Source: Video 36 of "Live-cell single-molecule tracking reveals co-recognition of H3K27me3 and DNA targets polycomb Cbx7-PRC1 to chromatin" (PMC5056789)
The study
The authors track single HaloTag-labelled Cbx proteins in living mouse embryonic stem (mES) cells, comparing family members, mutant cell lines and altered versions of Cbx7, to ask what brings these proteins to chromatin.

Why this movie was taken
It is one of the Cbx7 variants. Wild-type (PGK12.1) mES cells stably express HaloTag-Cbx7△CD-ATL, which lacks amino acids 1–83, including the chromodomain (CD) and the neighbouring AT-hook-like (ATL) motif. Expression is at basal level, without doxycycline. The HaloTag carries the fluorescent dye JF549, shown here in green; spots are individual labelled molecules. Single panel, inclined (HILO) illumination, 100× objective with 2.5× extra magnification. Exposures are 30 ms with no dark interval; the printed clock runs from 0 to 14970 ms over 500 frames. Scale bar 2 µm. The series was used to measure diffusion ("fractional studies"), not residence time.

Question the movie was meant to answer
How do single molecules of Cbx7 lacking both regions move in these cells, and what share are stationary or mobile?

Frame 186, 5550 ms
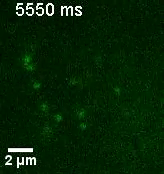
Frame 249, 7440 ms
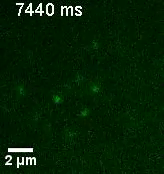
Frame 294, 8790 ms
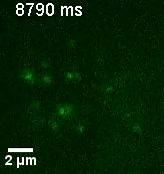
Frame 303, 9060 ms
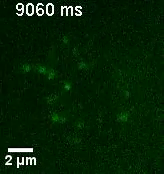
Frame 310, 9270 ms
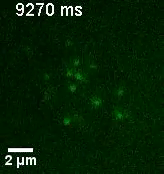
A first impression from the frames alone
One molecule alternates between rests of several hundred milliseconds and slow travel without disappearing. Seen: the molecule pauses around 5820–6060 ms, shifts about 0.8 µm by 6270 ms, rests within about 0.2 µm until 6900 ms, shifts again by about 7350 ms, holds within about 0.1 µm until 8100 ms, then moves about 1.2 µm by 8790 ms. Its spread grows about sixfold when time grows fourfold, slightly faster than simple diffusion, but one track cannot establish that. Inference: it switches between a held and a slow state without passing through a fast, blurred state. That would suit a complex that slides, hops between nearby sites, or stays tethered to a mobile chromatin segment. A single bound-versus-free description would miss this.

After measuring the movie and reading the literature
A Polycomb molecule pauses, creeps, and pauses again
One fluorescent molecule of a shortened Polycomb protein (Cbx7 without its histone- and DNA-reading part) stayed visible for almost four seconds in a stem-cell nucleus, alternating between near-stillness and slow wandering; one diffusion rate does not explain it, but ordinary switching between the authors' bound and intermediate classes could.

What is missing comes first: no chromatin marker was imaged, no three-state fit was run, and no movie tests loss of the Cbox in this construct. The cause is therefore untested. What is seen is one molecule in one cell.

In a living mouse stem-cell nucleus, a molecule of Cbx7 lacking its chromodomain and ATL motif can be followed for almost four seconds. It rests, creeps and rests again. My tracker recovers it from frame 176 to at least 300. Neighbours cross close by at 204-206 and touch it at 212-214 and 245, so a swap is not fully excluded; the last hold and move are clean.

The two clear rests have radii of gyration of 0.079 and 0.072 um, and a 1.13 um move follows. None of 300 simulated single-rate tracks, with the same localisation error and blur, matched the contrast between quiet and active stretches or the gain from a second state. The two levels are about 0.045 and 0.2 um2/s, with holds of 570 and 1110 ms. Some measurements do not help: the reader's first pause is hardly resolved, the faster-than-diffusion growth may be chance (P = 0.06), and a simple count of changes is no higher than diffusion gives.

The levels resemble the paper's bound class (0.032) and intermediate class (0.35 +/- 0.16 for this variant), which the authors read as non-specific chromatin contact or confinement. The ordinary explanation is one molecule changing class. The paper warns that averaging may hide such changes, but the figures I opened plot populations only.

How common is it? One of 4 long tracks here passes all three tests, against 0 of 22 for H2A, 2 of 9 for full-length Cbx7 and 2 of 16 for Cbx7 in Ring1a/Ring1b double-knockout cells. Those four were not checked by eye, three are mobile for only about 5% of the time, and the wild-type test used few simulations. CD-only and NLS gave 2 and 1 long tracks, too few to show absence.

This molecule never took a step above 0.27 um, so it made no sustained fast excursion while tracked. That cannot be generalised: a free molecule moves about 0.44 um per frame, past my linking radius, and would be lost. Hopping, sliding and tethering stay unresolved; motion of the chromatin itself is unlikely at this amplitude.

Within-track switching of nuclear factors and three-state PRC1 behaviour are in print. What remains new is one example track for this variant.

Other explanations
1. Single-rate Brownian motion with localisation noise: none of 300 simulations reached the Rg contrast or HMM gain. Against rejection: the threshold count and the MSD ratio do not separate it, but these are weak tests. About 3%.
2. Identity swap: possible at 204-206 and, less likely, at 212-214 or 245 where neighbours touch. The contrast survives from frame 207 on, and the last hold and the 275-295 move are clear of contact. About 10%.
3. Bound throughout to a mobile chromatin segment or nuclear body: MSD reaches 0.82 um2 at about 1 s, while the 22 long H2A tracks in another cell have D 0.001-0.045 um2/s and hardly shift. No chromatin reference in this cell. About 10%.
4. Stage or nuclear drift: neighbour correlations range from about -0.75 to +0.63 without a common direction, from only 12-23 shared frames each; the background test failed. About 3%.
5. True local hopping or sliding without a free state: same pixels as the best explanation plus a mechanism; not separable here because of the selection effect (about 8%, counted inside the 70%).

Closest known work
Nearest opened: PMC10954219 (passages): individual H2B molecules and chromatin-bound receptors switch between two low-mobility states within one track, over seconds, tested by permutation. Same: within-track switching of a nuclear protein. Differs: both states there are chromatin-bound; other proteins.
PMC7873255 (passages): RING1B in mES cells fits three states, the slow one put down to transient chromatin interaction or confinement. Same system and state scheme; no within-track switching of Cbx7 in the passages read.
PMC5970213 (passages): same group, Cbx7 and PRC2 as bound, confined and free; assumes switching within one 30-ms step is negligible. Population fits only.
PMC9053523 (passages): method for mixed-state tracks; cites HP1 work on transitions through intermediates. That HP1 paper (PMC9269880) is not in the open collection and stays a lead only.
Left as new: one example track of switching for Cbx7 lacking CD and ATL; no rate and no mechanism.

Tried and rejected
Background cross-correlation for drift: shifts scattered, tens of pixels in one block; not used.
One-step HMM gain as a population test: many immobile H2A tracks also passed, so alone it is not specific.
Rg ratio alone: no H2A track passed, but two nearly immobile tracks elsewhere did, so all three tests are now required.
Fixed-threshold change count: non-specific, 55% of Brownian tracks at D 0.116 score at least 1; the other positive in this movie (frames 1-66) does not reject a single rate on the Rg ratio.
Superdiffusion: not significant, P = 0.06.
One script failed on a missing import and was rerun.
Not run, no calls left: three-state HMM, eye check of the positive tracks in other movies, more simulations for Cbx7 wild-type.

